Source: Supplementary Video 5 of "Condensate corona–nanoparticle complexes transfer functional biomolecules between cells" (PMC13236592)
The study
The authors feed magnetic-cored, silica-shelled (mSiO2) nanoparticles to cultured human cells, collect the particles that the cells release again, which carry an added coat of cell-derived material, and give these purified "particle complexes" to fresh recipient cells to follow coat and core separately.

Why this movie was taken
It is one of the live-cell recordings of coat, core and an organelle together in recipient cells. According to the caption, A549 cells were treated with A549-derived particle complexes at 40 µg/ml. Red: coat, labelled with NHS-AF405 dye. Green: particle core, labelled with FITC. Blue: MitoTracker, marking mitochondria. Yellow or orange means red and green overlap. Single panel, live confocal imaging, 366 by 366 pixels, 155 frames (about 116 distinct). Scale bar 3 µm. No clock is printed and the frame interval is not given in the caption.

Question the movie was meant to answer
How do the coat and core signals behave relative to each other and to the mitochondria over time, and do the nearby mitochondria change?

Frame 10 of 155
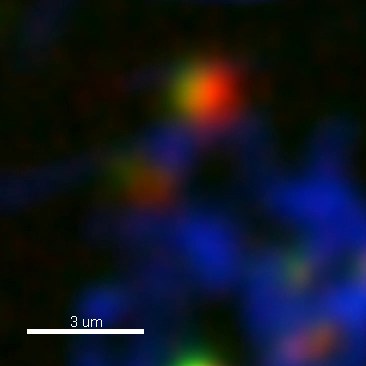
This is a patch of A549 cytoplasm about 9 µm across, where recycled particle complexes share space with the mitochondrial network. Each complex has a magnetic, silica-shelled core carrying FITC and a coat of material from the cells that released it, tagged with NHS-AF405. Cells generally take up such particles by endocytosis and move them along microtubules through endosomes towards lysosomes, where a coat can be digested while silica persists. Mitochondria travel on the same tracks, divide, fuse and touch endolysosomes. Following coat, core and MitoTracker together tests whether coat and core part, and whether nearby mitochondria respond.

Coat and core are mostly associated from the start. Two complexes sit at the network edge about 2.3 µm apart, the larger nearly 2 µm across with saturated coat, and core leans outward by about half a micrometre in both. The first image is held until frame 9. In one step both complexes then dim in coat and core and shift about 1 µm, while deeper deposits and a thin mitochondrion reaching out past the smaller complex come into view. A change of focal plane explains such joint dimming better than digestion. Core again leans to the same side in both, so channel misregistration or movement between exposures could mimic early separation. The deeper mix is uneven: one deposit is mostly core, another mostly coat and overlapping MitoTracker, which at this resolution shows proximity, not entry.

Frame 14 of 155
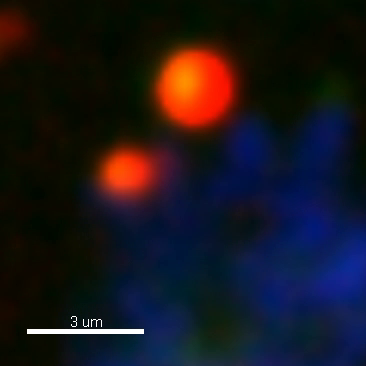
The complexes regain the strong coat signal they had at the start, and the mitochondria reappear in a new arrangement, after a single abrupt step most simply explained by vesicles moving vertically or the focal plane shifting. The coat dye is a fixed supply, so the cell cannot make more of it. Both peripheral complexes nevertheless brighten together, while MitoTracker dims and blurs and the deeper core-rich and coat-rich deposits drop out of view. Vesicle clustering could add coat locally, but would not explain all these changes; the larger complex's apparent size of about 2 µm is partly saturation.

Coat and core now overlap more closely: the coat centres have shifted about 0.4 and 0.7 µm toward where the cores lay, and the cores have moved only about 0.2 µm. The earlier offset was therefore not progressive coat shedding, and a fixed channel misregistration alone cannot explain it; motion between exposures or focus probably contributed. A faint coat-positive patch persists beside the smaller complex. The dimmer mitochondria are not yet evidence of depolarization or fragmentation.

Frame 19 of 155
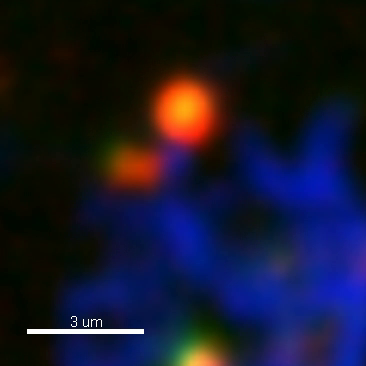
The larger complex moves about 0.6 µm toward the mitochondrial network, carrying coat and core together and narrowing its gap to the smaller complex from nearly 3 to about 2 µm. That suits one endosome or lysosome holding both, although a single step cannot distinguish motor transport from drift. Its core now lies near the centre of a smaller coat signal. Coat dims on both complexes while MitoTracker brightens and resolves into rods and a forked element, so refocusing explains this better than coat digestion and argues that the earlier mitochondrial dimming was not lasting depolarization.

In the smaller complex, core signal again extends about half a micrometre beyond the coat, away from the network. Because the larger complex lacks that offset, uniform misregistration cannot explain it; separate particles within a cluster, motion between exposures or partial separation could. A short mitochondrion, partly overlapping residual coat signal, sits between the complexes, showing proximity rather than transfer. Another deposit containing both labels reappears deeper in the network.

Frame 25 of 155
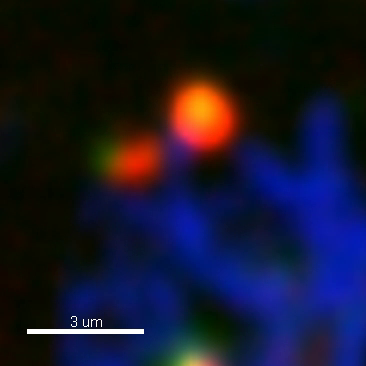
Coat and core are now less well aligned in the smaller complex: its coat signal becomes more compact and brighter, while most of its core signal lies in a patch roughly 0.7 µm away, on the side facing away from the network. Only a weaker second core spot remains inside the coat. The patch is somewhat brighter than the complex's core was before, so core is displaced rather than lost. Since coat dye cannot be replenished, the coat's brightening probably reflects focus or vesicle rearrangement. The patch could be a separating particle or a second, coat-poor particle in the same cluster. Movement between channel exposures still competes, because everything changed in one step.

The larger complex shifts about 0.4 µm toward the forked mitochondrion with both labels together, so its vesicle probably still holds them. Its core sits slightly off-centre in the coat, but in a different direction from the smaller complex's offset. The coat edge now overlaps the short mitochondrion, indicating close apposition at most. Nearby mitochondria bend and reposition, with one fork arm straightening and a long rod appearing more continuous, but show no clear fragmentation or loss of MitoTracker.

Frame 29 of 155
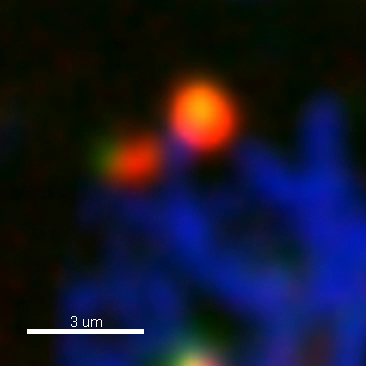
Neither the particle complexes nor the mitochondria visibly change over this interval. The smaller complex keeps its compact coat with the faint core patch on the side away from the network, the larger complex still holds both labels against the short mitochondrion, and the forked and long mitochondria keep their shape and MitoTracker signal.

This stillness probably isn't a biological pause. Vesicles and mitochondria in live cytoplasm normally jiggle, and even the faint background is essentially unchanged, so the same recorded time point is most likely being repeated. The persistent core offset therefore isn't independent evidence that coat and core have stably separated, and the steady mitochondria don't add evidence that they tolerate the complexes. Testing whether the core patch is leaving its coat requires the next genuinely new time point: a separating core should move further from the coat, whereas motion between exposures should change the offset's size or direction.

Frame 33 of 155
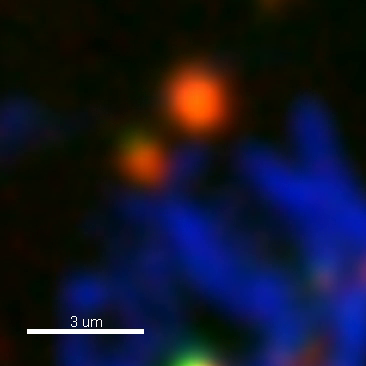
Coat and core draw closer in the smaller complex instead of parting further, so this new time point fails the test for progressive separation. The core centre, previously about 0.7 µm from the coat centre, now sits only about 0.4 µm away and in a different direction, and one elongated core signal again overlaps the coat. A cluster of unevenly coated particles turning within one vesicle would do this; so would motion between channel exposures.

The larger complex retreats about 0.4 µm from the network with both labels still together and core nearly centred, undoing its last approach. It no longer overlaps the short mitochondrion, so that apposition was transient. This back-and-forth suits jiggling or bidirectional transport better than steady delivery. Coat dims on both complexes and in the deep core-rich deposit, which could reflect focus, bleaching or real loss. The forked and long mitochondria reposition slightly but stay elongated and well stained, showing no clear damage.

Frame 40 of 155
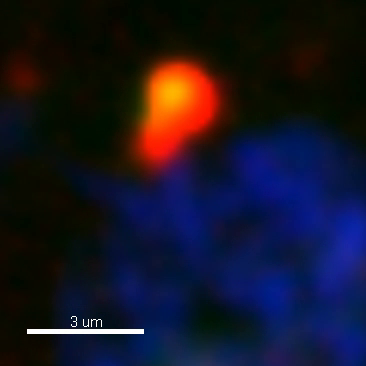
The two peripheral complexes come together, probably as neighbouring endolysosomes docking or fusing. In a first step their centres close from about 2.1 to 1.4 µm, and in the second their coat signals join into one body. The centres get no closer in that second step, so brighter, saturated coat signal could simply bridge the gap; two touching vesicles would look the same.

Coat and core do not follow one course. In the first step the smaller complex's coat shifts toward the larger complex, while its core signal stays as bright as before but lies about 0.8 µm from the coat, outward and beside the larger complex. In the joined body, core concentrates in the larger lobe with a tail toward the smaller one, while the smaller lobe's end and one flank are mostly coat. This revives partial separation as a possibility, though particle mixing or motion between exposures could also produce it.

The short mitochondrion briefly overlaps the smaller coat. The fork and long rod give way to shorter, curved profiles, then dim and blur as coat brightens, recalling the earlier focus shift, so fragmentation remains unproven.

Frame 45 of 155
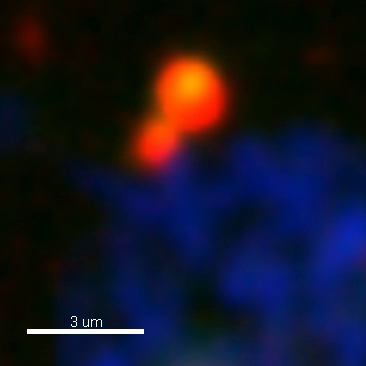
The two peripheral complexes are probably two vesicles tethered or docked together rather than fully fused. After holding one arrangement, most likely repeats of a single time point, their joined coat signal resolves in one step into two rounded lobes with a narrow waist, and their centres sit about 1.5 µm apart instead of 1.4. Blur or saturation could still supply the remaining bridge, and a brief partial fusion isn't excluded.

Core signal reappears in the smaller lobe, on the side toward its neighbour, so the core-poor state noted earlier wasn't lasting loss of core. In the larger lobe, the core peak shifts about half a micrometre while the coat body moves only about 0.2 µm. That suits particles rearranging inside a shared vesicle, or motion between exposures, better than steady uncoating.

The smaller lobe still abuts the short mitochondrion. Deeper mitochondria remain dim and blurred, and one broad, rounded patch could be overlapping or out-of-focus mitochondria, so swelling or fragmentation isn't shown.

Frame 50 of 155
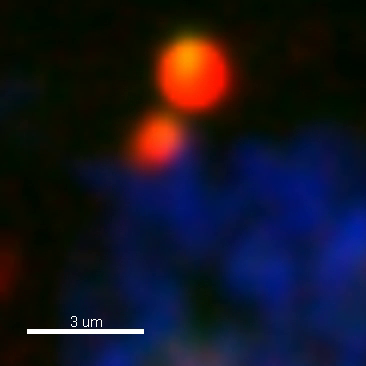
The two complexes part, so they were probably separate vesicles in brief contact, and the possible fusion raised earlier now looks unlikely. After an unchanged stretch, probably one repeated time point, the larger complex moves about 0.5 µm away from the mitochondrial network in a single step, while the smaller shifts by less than 0.2 µm. Their centres are now about 1.9 µm apart, and the saturated coat bridge between them drops to roughly half its displayed brightness; the remainder may be blur, so a thin link isn't excluded. Because mainly one moved, stage drift can't explain it; transport by motors or a loosened tether could, though one step can't tell which. Lysosomes in other cells usually untether after contact rather than fuse (PMC9437119).

The larger complex carries both labels along, but its core peak leads the coat centre by nearly 0.5 µm, up from about 0.3, and faint core signal reaches past the leading edge. Motion between exposures would produce just this, especially as coat and core stay overlapped in the nearly stationary smaller complex. The mitochondrion beside that complex remains apposed, and the network stays dim and blurred without clear structural change.

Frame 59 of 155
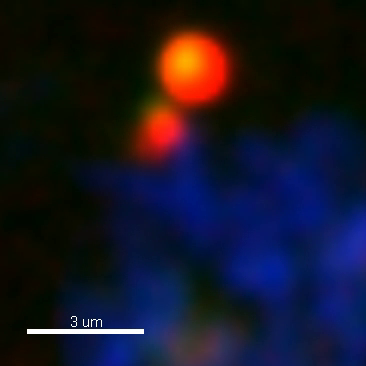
The smaller complex follows the larger one outward, so their parting was only partial. In a single step between stretches of repeated images, it moves about 0.3 µm and the larger about 0.15 µm, narrowing their separation from 1.9 to nearly 1.8 µm without restoring the saturated coat bridge. A loose tether or a shared track could do this, as could chance jiggling.

The core offset now switches partners. In the larger complex it falls from about 0.5 to 0.3 µm as that vesicle moves less, supporting motion between exposures over uncoating. The smaller complex's core keeps its brightness but now lies about 0.6 µm from the coat centre on the outward side, with a dim coat tail opposite. That offset exceeds the recorded displacement, so a coat-poor particle in the cluster, or partial separation, remains possible.

The neighbouring mitochondrion still touches the smaller complex. MitoTracker outlines some branches slightly better, with no clear loss or fragmentation.

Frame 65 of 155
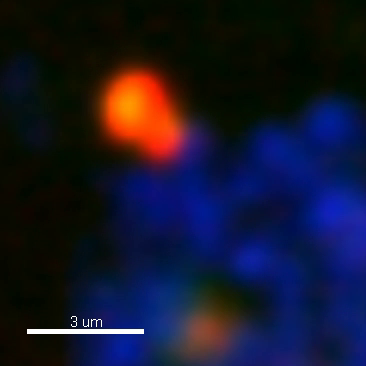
The larger complex swings about 70° around the smaller one while drawing in, which strengthens the case for a tether or shared track. In two steps it travels nearly 2 µm, with coat and core together, while the smaller shifts under 0.3 µm, so drift cannot explain it. Their centres close from nearly 1.8 to about 1.15 µm, nearer than in their first contact, and saturated coat again bridges the two lobes. Core, which isn't saturated, still resolves into two peaks about 1.1 µm apart. Two docked endolysosomes with separate contents therefore fit better than fusion with mixing, though a partial fusion isn't excluded.

Between these steps both coats dim as a deep deposit flares with coat and core and MitoTracker sharpens; all then reverses, pointing to focus rather than coat digestion. At that moment core lies to the same side of coat in all three deposits, suggesting a shared imaging offset rather than uncoating. The adjacent mitochondrion stays apposed, and the sharper view shows a branched network with some rounded profiles, possibly tubes seen end-on, without clear fragmentation.

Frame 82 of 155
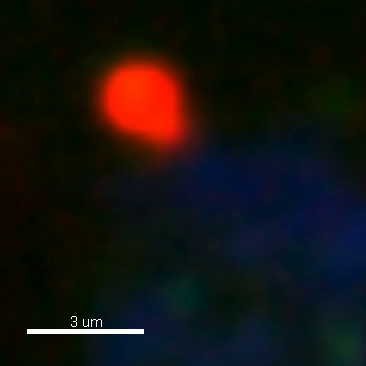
The two complexes stay closely joined, most likely as docked vesicles: saturated coat hides any boundary, but core keeps two separate peaks about 1.1 µm apart while the pair moves. First the smaller lobe presses against its neighbouring mitochondrion until coat and MitoTracker overlap. Then the larger lobe moves roughly half a micrometre away from the network, leaving a core-bearing neck and a dim, core-poor coat tail. The tail could be a stretched membrane link, motion blur or another coat-rich particle. The core peak shifts further than the coat, along the same direction, as motion between exposures would produce. The mitochondrial contact fades, so it was again transient.

In the last step the tail vanishes and the coat rounds up into a nearly single body. Its core signal almost disappears while coat stays bright, leaving two very faint spots in roughly the same arrangement, so the cores have not merged. Core loss is one reading, and acid quenching of FITC in a lysosome is another. However, MitoTracker dims across the whole network and the deep deposit vanishes simultaneously, so a focus shift probably contributes, and mitochondrial depolarization isn't established. Core recovery at a later time point would argue against lasting separation.

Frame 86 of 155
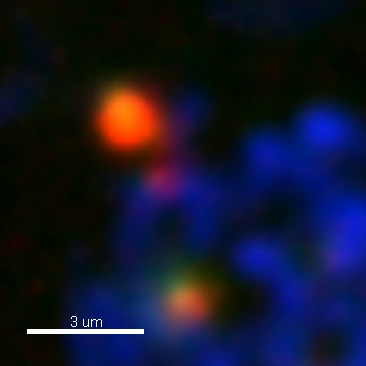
Core signal returns strongly in the main complex, passing the test set earlier: its near-disappearance was not lasting loss of core. MitoTracker brightens across the network and the deep deposit reappears with both labels, so refocusing probably explains much of the recovery. Relief of acid quenching isn't excluded, but wouldn't restore mitochondria too. The mitochondrial dimming was likewise not lasting depolarization.

The nearly single body gives way to a rounded complex about 1.5 µm wide and a much dimmer coat patch about 1.7 µm away, overlapping a mitochondrion. If that patch is the former smaller lobe, the vesicles have parted; it could instead be another coat-rich deposit brought into focus. Only a faint core spot lies about half a micrometre beside it, making it a candidate for separated coat, but its overlap with MitoTracker shows proximity, not transfer.

In both the main complex and the deep deposit, core leans to the same side by about 0.3 µm, again suggesting a shared imaging offset. The mitochondrial knob beside the complexes now appears as a narrow stalk well over 1 µm long, joined to the network near the coat patch and passing close to the main complex. The other mitochondria appear as arched and rounded profiles, without proven fragmentation.

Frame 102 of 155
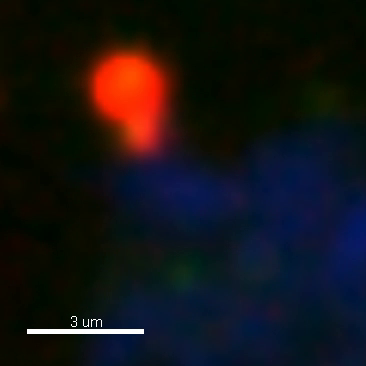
The smaller vesicle is probably still docked beside the larger complex, so the parting I allowed at frame 86 now looks less likely. Over three steps, a coat-rich lobe reappears on the larger complex's network-facing side while the dim patch on the mitochondrion is still visible. That patch is therefore better explained as a separate coat-rich deposit. It shifts along with the nearby MitoTracker signal, and its distance from the main complex grows from about 1.8 to nearly 2.9 µm, which suits close apposition to that mitochondrion but doesn't show coat transfer.

The main complex moves outward about 0.7 µm with both labels together. In the last step its coat and the lobe brighten, core weakens relative to coat, the deep deposit nearly vanishes and MitoTracker dims everywhere. This pairing, seen before and reversed, suggests that the complexes sit at a different height from the network and focus has moved toward them. Acid quenching or real core loss remains possible, but neither lasting separation nor mitochondrial damage is shown.

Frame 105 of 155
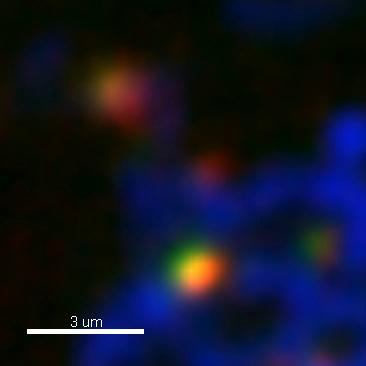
Coat and core still travel together in most deposits, and the last step's core weakening reverses, as focus moving back toward the network would predict. The main complex loses most of its coat brightness while barely changing position, so its core is again visible beside the coat. The deep deposit brightens strongly with both labels, and MitoTracker recovers throughout the network. Digestion or acid quenching in one vesicle would not produce all of this at once.

Core leans by up to about 0.5 µm to the same side of coat in the main complex, the deep deposit and a third, dimmer deposit, which strengthens the case for a shared imaging offset. The coat-rich patch by the mitochondrion shows no clear core even on that side, so it remains the best candidate for separated coat, or a particle that arrived core-poor. The docked lobe is too faint to judge. Mitochondria form continuous, looping profiles, with no clear fragmentation.

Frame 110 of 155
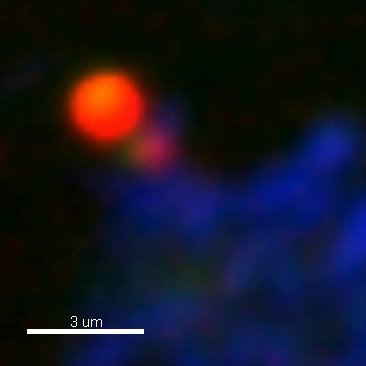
The main complex still holds coat and core together, and a smaller vesicle again lies beside it, about 1.6 µm away on its network-facing side. After a stretch of probably repeated images, the main complex shifts about half a micrometre while its coat brightens to saturation. The deep deposit fades to a faint haze and the mitochondrial loops blur and dim. This familiar pairing points to focus moving toward the peripheral complexes, rather than coat accumulation or mitochondrial depolarization.

The smaller lobe carries coat, faint core on one flank and some overlapping MitoTracker signal, indicating proximity to a mitochondrion. It is probably the docked vesicle returning to view, but the coat-rich patch has vanished from its place about 1.6 µm away, so that patch may have moved here. If so, it wasn't core-free, weakening it as a candidate for separated coat. Core leans in different directions in the two bodies, so one uniform imaging offset cannot explain both; particle arrangement or motion between exposures may contribute.

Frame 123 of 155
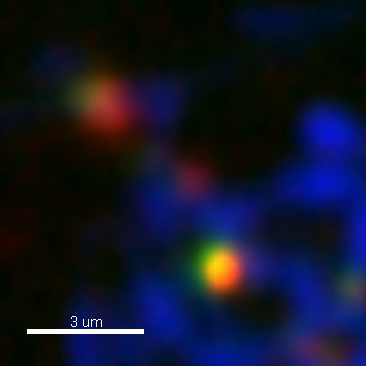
Coat and core remain together in the main complex and deep deposit, and the coat-rich patch again looks like the best candidate for separated coat. First the main complex's coat stretches toward its docked neighbour, whose coat fades relative to core. In the next step the main coat dims sharply as a deep deposit flares with both labels and MitoTracker resolves into loops around it, so focus has probably moved back to the network and coat digestion isn't needed.

The patch reappears about 2.9 µm from the main complex, its distance before it vanished, while a faint core-bearing haze marks the docked lobe's place. The two are therefore probably different bodies, making my suggestion that the patch had moved less likely. Alternatively, the lobe's coat slid about 1 µm inward, leaving core behind; one step can't exclude this.

Core leans the same way in both bright deposits and a third, dim one, by about 0.45 µm in the main complex and 0.25 µm in the others, as an imaging offset plus motion would produce. The mitochondrial stalk beside the complexes persists; its link to the network dims relative to its tip, which meets a thin, faint mitochondrion running outward. That may be a constriction or a change of depth, and the network shows no clear fragmentation.

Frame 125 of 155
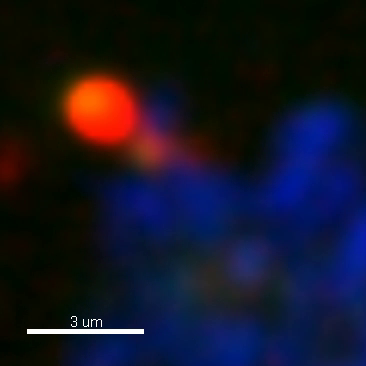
The docked vesicle still holds both coat and core beside the main complex, so a core left behind by departing coat now looks unlikely. Its coat returns about 1.6 µm from the main complex, where only a core-bearing haze remained before. The coat-rich patch's former site is now nearly empty, but a faint coat streak runs from the lobe toward that area. Two bodies at different heights explain this best, although coat sliding back to the lobe isn't excluded.

The main complex moves only about 0.25 µm while its coat saturates, the deep deposit fades and the mitochondrial loops blur, again suggesting that focus has moved outward from the network. Its core is still off-centre on the same side by about 0.45 µm, unchanged from the last time point, so the labels aren't steadily parting. A dim coat spot without clear core appears farther out, possibly a core-poor particle. The mitochondrial stalk beside the complexes is still joined to the network, and mitochondrial damage isn't shown.

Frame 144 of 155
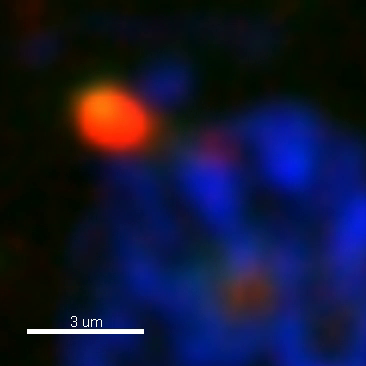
The mitochondrial stalk beside the complexes gives way to a rounded mitochondrion about 1.1 µm across, set apart from the network, so this may be a fission event. MitoTracker in the link falls from about two-thirds of the tip's brightness at frame 125 to a third at frame 130 and under a fifth at frame 144, while the tip stays bright and moves outward by most of a micrometre. Because both tip and network are in better focus than before, defocus alone explains the gap less well; a link at another depth, or attachment to the thin outer mitochondrion, isn't excluded. In other cells lysosomes mark over half of mitochondrial division sites, but most such contacts don't lead to division (PMC8429648). The main complex, docked vesicle and coat-rich patch all lie within about 1 to 1.5 µm, which shows proximity, not cause.

The docked vesicle and the patch are clearly different bodies: both are visible at once, about 1.3 µm and 2.5 to 2.8 µm from the main complex, so sliding of one coat between two sites is no longer needed. The patch stays at the end of a rod-shaped mitochondrion through several distinct time points, a more lasting apposition than earlier contacts, and shows no clear core; whether its coat separated here or arrived core-poor is unknown.

The main complex moves about 0.4 µm toward the network overall with both labels, its core still about 0.4 µm off-centre on the same side. The docked vesicle is barely visible at the end; defocus, movement behind its neighbour or fusion could explain that.

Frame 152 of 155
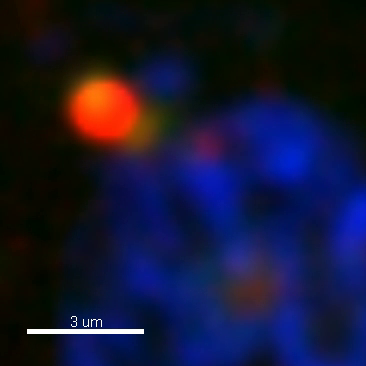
The docked vesicle is still present, so the fusion I allowed at frame 144 now looks unlikely. In one step between repeated images, the main complex moves about 0.3 µm away from the network and changes from an oval to a nearly round body, while the smaller vesicle reappears on its network-facing flank, about 1.1 µm away. The oval probably blended the two vesicles, although focus could contribute.

The smaller vesicle carries both labels, but its core is now strong relative to a dim coat and extends roughly half a micrometre further toward the network. In the main complex, core instead leans outward by about 0.3 µm, so a uniform imaging offset cannot explain both. Partial coat loss or a coat-poor particle is possible, though motion between exposures competes.

The coat-rich patch shifts by a quarter micrometre but remains beside its rod-shaped mitochondrion, without clear core, prolonging their apposition. The rounded mitochondrion stays bright and apart from the network and moves about 0.2 µm further out, strengthening the case that it has detached from the network, while the other mitochondria keep their general shapes.

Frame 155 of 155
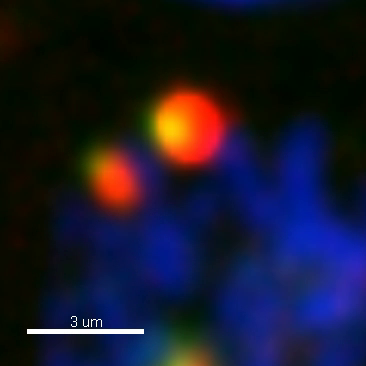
The cell has not rearranged here: the recording has returned to its first time point. Vesicles, mitochondria and even the faint background match the image shown in frames 1 to 9, with the larger complex again beside the forked mitochondrion and the smaller one about 2.3 µm away. The apparent parting of the docked pair, the loss of the coat-rich patch and the absence of the isolated mitochondrion in these last images are therefore not outcomes. The last real time point is the one held through frame 153, with the two vesicles docked, the patch beside its rod-shaped mitochondrion and the rounded mitochondrion apart from the network.

The returning image does show the starting relation again: both bright complexes and a deep deposit hold coat and core together, with core displaced to roughly the same side. Comparing start with last real state, coat and core still travel together in the main complex, so the movie shows persistent but fluctuating association. One core-poor coat patch and one mitochondrion that apparently separated near the complexes are its clearest changes, and neither has a proven cause.

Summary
A549 cells probably hold these recycled complexes in endosomes or lysosomes, where enzymes could digest the coat while the silica-shelled core persists. No vesicle marker confirms this. At the start, two peripheral complexes carry both coat and core beside the mitochondrial network, while deeper deposits have uneven label mixtures. The pair approaches, touches around frame 40, draws partly apart by frame 50 and swings back into contact by frame 65. Core keeps two separate peaks through that second contact, which suits docked vesicles better than fusion. Core signal nearly vanishes by frame 82 but returns by frame 86, along with MitoTracker. A coat-rich patch with very little core then recurs beside mitochondria and stays at the end of one rod through frame 153. Meanwhile a mitochondrial stalk beside the complexes (frames 86–125) becomes a rounded mitochondrion apart from the network (frames 130–153). Frames 154–155 repeat the opening image, so they are not a late outcome. The movie holds only 30 distinct time points. Its interval isn't given; the companion endoplasmic reticulum movie shows about 21 s per image, and the same rate here, which is a guess, would make about 10 minutes.

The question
The movie answers the question partly. Coat and core mostly stay associated and move together, but their overlap fluctuates. In deep deposits seen from frame 60 to frame 130, core lies about 0.2–0.4 µm to the same side of coat whenever both are clear, so part of the offset is probably imaging. Larger offsets in the peripheral complexes shrink or reverse (frames 25–33), and lost core signal returns (frames 82–86), so steady uncoating isn't shown. The coat-rich patch (frames 86–153) has far less core than deposits of similar or dimmer coat in the same images, making it the best candidate for separated coat, but it could have arrived core-poor. Complexes repeatedly touch mitochondria (frames 45–82), and the patch stays close to one for longer, showing proximity rather than transfer. Most mitochondria keep their MitoTracker and elongated shape, but one beside the complexes apparently separates. Focus changes, motion between channel exposures, saturated coat signal and the lack of untreated cells limit the answer.

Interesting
1. A mitochondrial stalk next to the complexes appears to pinch off (frames 125–144). It may be fission at a vesicle contact, or a tube whose link lies at another depth. In other cells lysosomes mark over half of division sites, although most contacts don't lead to division (PMC8429648). Confidence is moderate that it separated from the network and low that the complexes caused it. Fast volumes with Drp1 and LAMP1 markers, compared with untreated cells and bare particles, would test it.

2. A coat-rich patch stays at a mitochondrion's end (frames 123–153), with roughly a fifth of the core signal of comparable deposits. Coat may have separated, arrived core-poor, or passed to unlabelled endoplasmic reticulum touching the mitochondrion. Confidence is high that it is core-poor, moderate for proximity and low for transfer. A pH-insensitive core dye, an endoplasmic reticulum marker, measurement of single complexes before uptake, and bafilomycin or protease inhibitors could distinguish these.

3. Two complex-bearing vesicles repeatedly meet, part and rejoin (frames 40–153). Lysosomes elsewhere tether for about a minute and mostly untether without fusing (PMC9437119). I am moderately confident of repeated contact, but not of exchange by brief "kiss-and-run" fusion. Fast volumetric imaging with a LAMP1 membrane label and differently tagged coats would test it.

